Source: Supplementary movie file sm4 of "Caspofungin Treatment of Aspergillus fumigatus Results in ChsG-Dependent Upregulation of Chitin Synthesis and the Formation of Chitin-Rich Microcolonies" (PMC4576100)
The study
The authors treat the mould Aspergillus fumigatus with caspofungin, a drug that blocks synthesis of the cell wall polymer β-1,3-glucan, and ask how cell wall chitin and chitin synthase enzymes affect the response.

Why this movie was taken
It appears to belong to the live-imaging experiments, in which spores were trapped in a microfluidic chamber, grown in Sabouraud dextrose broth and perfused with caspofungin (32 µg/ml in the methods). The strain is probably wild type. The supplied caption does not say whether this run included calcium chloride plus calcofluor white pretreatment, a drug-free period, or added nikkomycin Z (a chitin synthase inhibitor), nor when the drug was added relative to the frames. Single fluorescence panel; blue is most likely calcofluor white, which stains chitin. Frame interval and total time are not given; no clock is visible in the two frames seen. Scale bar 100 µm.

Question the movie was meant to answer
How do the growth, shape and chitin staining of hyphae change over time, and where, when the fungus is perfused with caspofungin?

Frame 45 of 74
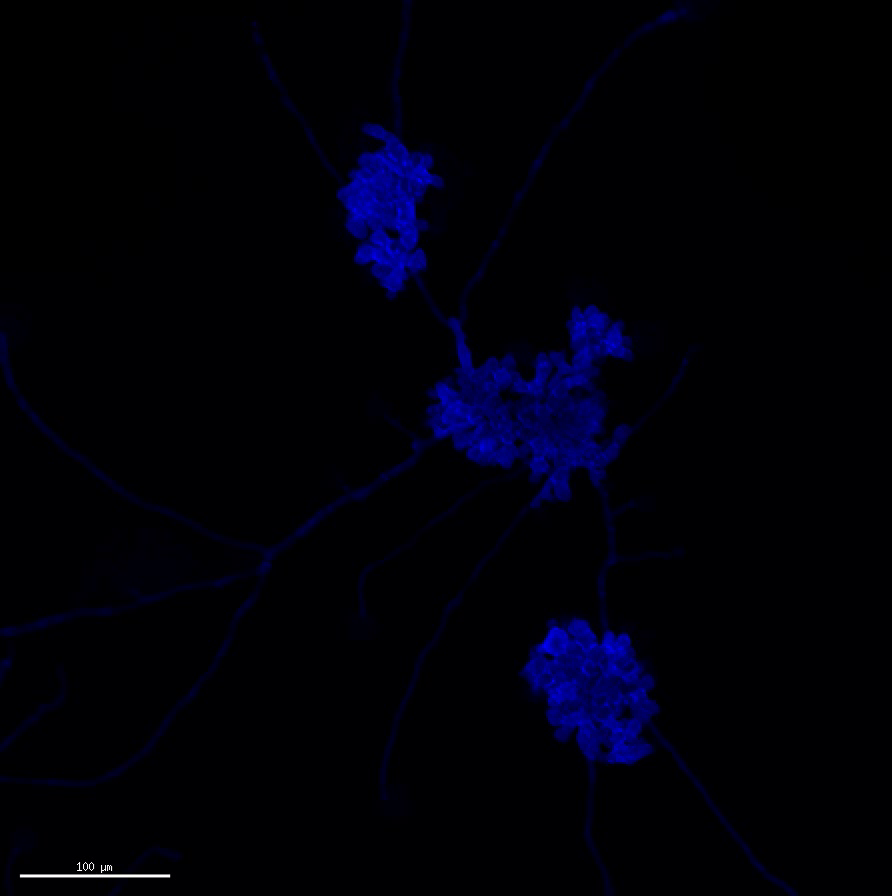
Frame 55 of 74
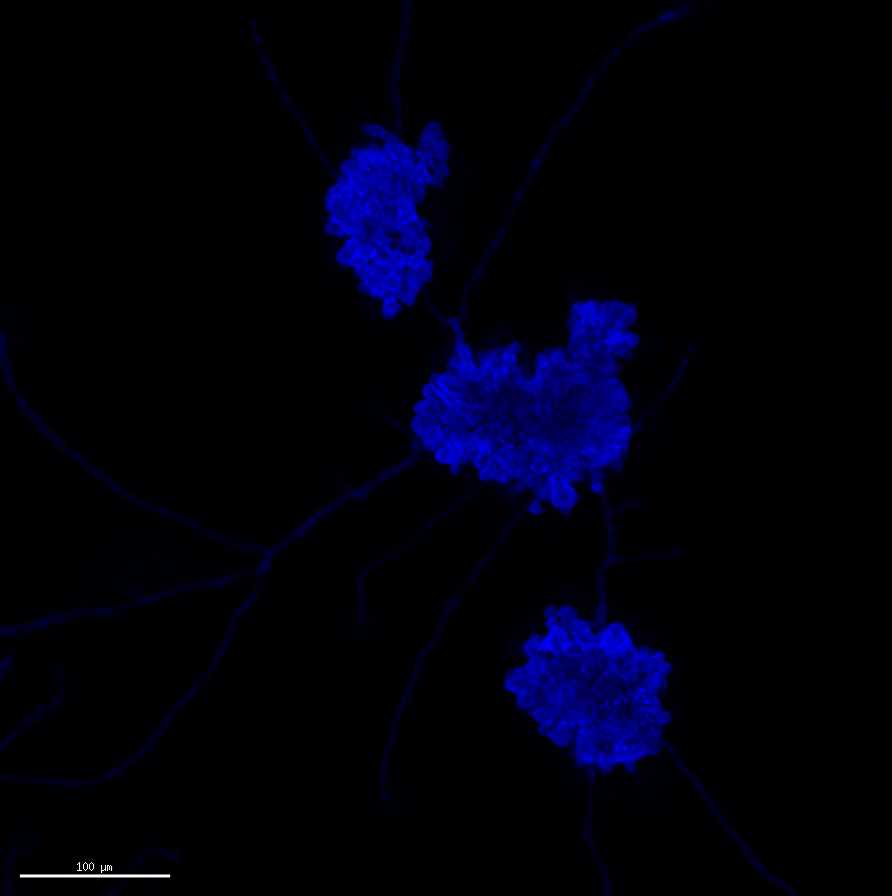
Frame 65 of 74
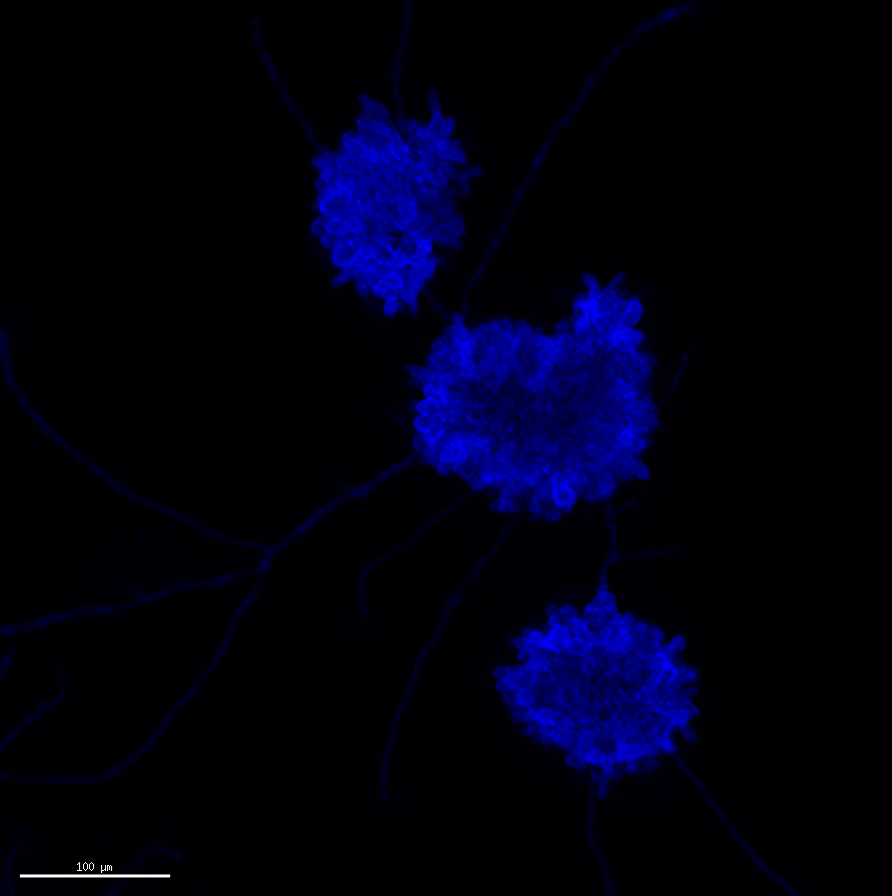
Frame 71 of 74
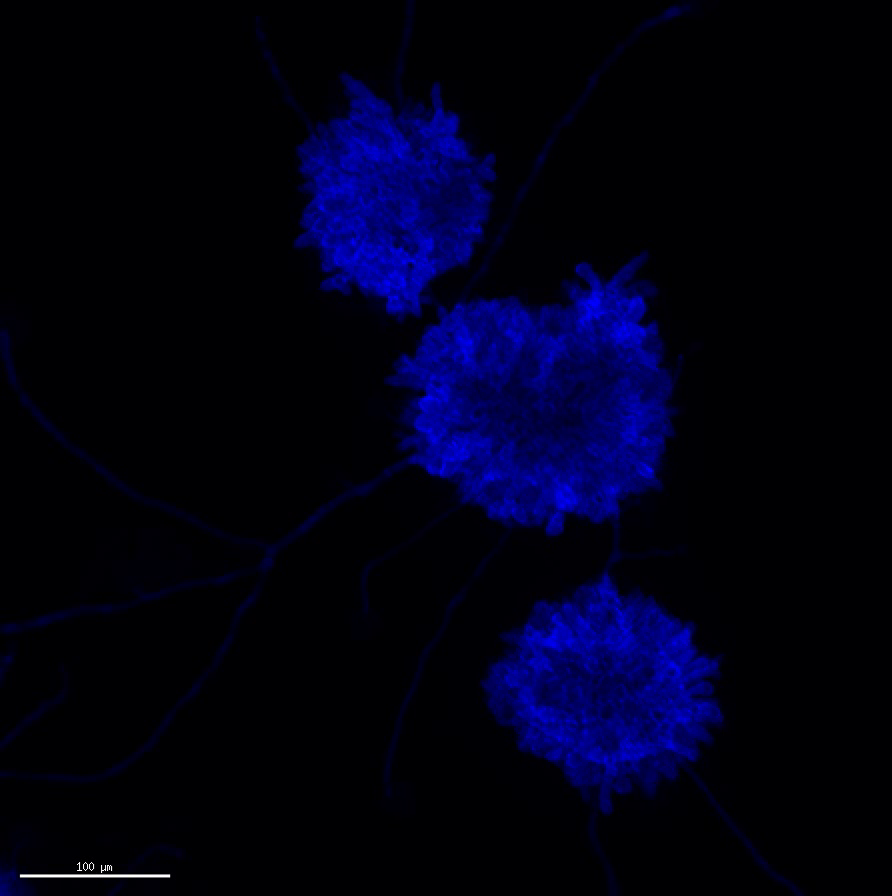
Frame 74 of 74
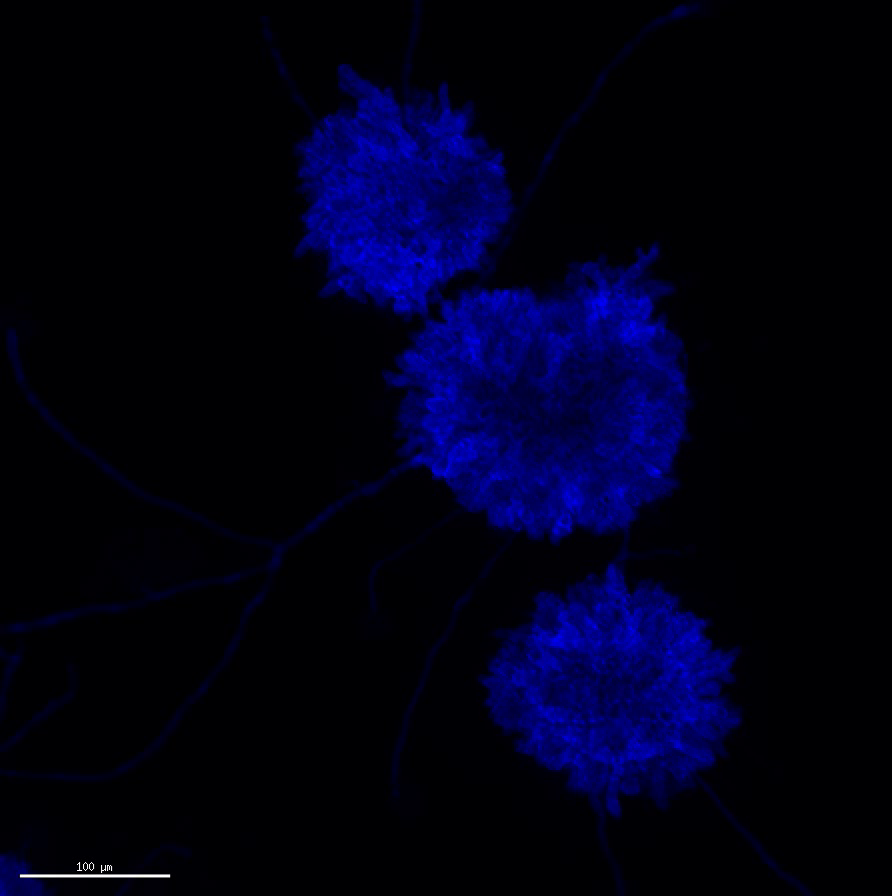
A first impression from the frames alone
Three separate clusters change growth mode at about the same time: narrower tips, finer texture, faster margins, weaker staining of new wall. Seen: blunt lobes dominate to about frame 57. Between about frames 61 and 69 all three clusters put out narrower, pointed branches and look more finely filamentous. The notes' margin gains, very roughly 1 µm per frame in frames 35-55 and 1.5-2 µm per frame in frames 65-74, suggest a speed-up, and newly covered area stains less than older lobes in the same period. The clusters began regrowing at different times and sit on different compartments. Inference: near-synchrony is easier to explain by a shared change (drug withdrawal, medium, flow or dye change) than by each compartment adapting on its own clock. A common adaptation timer since drug arrival, or a focus change, would also fit. The notes treat tolerance versus drug removal as inseparable; the timing itself is evidence.

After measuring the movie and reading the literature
Three drug-stressed mould clumps speed up together
In one field, three of three clumps of mould regrowing under wall-blocking drugs spread faster and looked more finely branched from about frame 57 onward, but the cause, and how exactly the three were in step, could not be tested.

First, what is missing. No perfusion or temperature log, no constant-drug field and no second field with staggered treatment is available, so the proposed shared cause cannot be tested. The timing test itself is split: fluorescence supports near-synchrony, DIC does not confirm it.

After caspofungin burst most tips, three sites on one mycelium regrew as lobed, brightly stained clusters. All three of three later spread faster: from about 0.4-0.7 µm per frame at frames 53-58 to 1.2-1.3 at frames 66-71. DIC rises in all three as well, weakly in the central cluster. At the brightest threshold the upper cluster does not speed up, because its new growth is dim. A slowdown beforehand is less general: compared with frames 38-48 it is present in two of three clusters in blue and one of three in DIC, though a short local dip near frame 57 appears in all three in blue. Relative area growth only returns to its earlier level.

Fluorescence turning points at thresholds 40 and 60 lie at frames 54.5-59.5, earlier than the reader's 61-69, with overlapping intervals; the central one may be cut off by the search limit.

The clusters look finer and more radial in both channels. Measured narrowing is clear in at most one of three. Weaker staining of new wall is poorly supported: old walls dim by 9-18%, and the central rim ends where it stood at frame 49.

One possible external sign is that field drift quickens and DIC background leaves its plateau near frames 57-58. The drift was sub-pixel and partly under way already, and larger optical steps at frames 30-41 brought no common speed-up. I treat it as a lead.

Figure 3 is this field; its last panel, after caspofungin plus nikkomycin Z, matches about frames 60-62. The change thus begins in captioned combined treatment and continues past the last panel. No withdrawal is described, and captioned withdrawal in sm1 left hyphae wide and lysing. The paper states that the combination did not inhibit growth and, in the passages read, does not describe this late change.

The nearest opened paper describes fast, more normal hyphae emerging from chitin-rich microcolonies after 2-3 days; recovery after drug removal is also known. What remains is one field, three clusters and no independent repeat: a modest new case of a known kind. I put a shared chamber change at 45%, a common internal timer at 30%, and overlap of independent accelerations at 10%.

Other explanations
(1) Common internal timer since drug arrival, such as early paradoxical growth: about 30%. For: a review describes fast, near-normal hyphae with normalised chitin emerging from chitin-rich microcolonies. Against: that takes about 2-3 days; narrowing and chitin normalisation are weak here.
(2) Independent gradual acceleration of each cluster that happens to overlap: about 10%. For: the change of form is gradual, hinges are edge-limited, DIC does not confirm synchrony, and only 3 clusters exist. Against: tight threshold-40 hinges.
(3) Delayed response to nikkomycin Z itself: about 10%. The local dip may fall in combined treatment, but the addition frame is unknown.
(4) Focus, dye or changed frame interval alone: about 5% for speed and form, though likely much of the staining drop. Against: DIC shows both speed and form; the rise is gradual. For: old walls dim too, and DIC focus varies.
Not excluded within any of these: the clusters may still be linked through the mycelium; compartment separation was not tested.

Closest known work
Nearest: PMC5872308 (opened, passages): paradoxical growth of A. fumigatus, fast hyphae of normal morphology with normalised chitin emerging after about 2-3 days from slow, hyperbranched, chitin-rich microcolonies. Same: order and direction. Left as new: near-common timing in 3 clusters of one field, during or after nikkomycin Z co-treatment; normalisation here is much weaker.
PMC3334906 (opened, passages): widespread microcolony recovery after echinocandin removal; withdrawal is known there, not here.
PMC12884456 (opened, passages): microfluidic caspofungin imaging; individual tips resume after 45 min to 9 h, so timing is heterogeneous.
PMC4576100: source, opened.
PMC5610538: tried, not in the open collection. PMC9239232, PMC5472186: abstract openings only.

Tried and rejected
Skeleton width: pixel quantisation. Roughness: rises only in the upper cluster. Lagged correlation: inflated by a shared smooth trend. DIC change points: unstable, two at the search limit, central slope change negative. Threshold 90: upper cluster shows no speed-up. Pre-turn slowdown as a general claim: holds against frames 38-48 in 2 of 3 clusters in blue, 1 of 3 in DIC. First margin script gave no output; rerun. sm3 as a replicate: same field. Dating nikkomycin Z from figure labels: inconsistent.

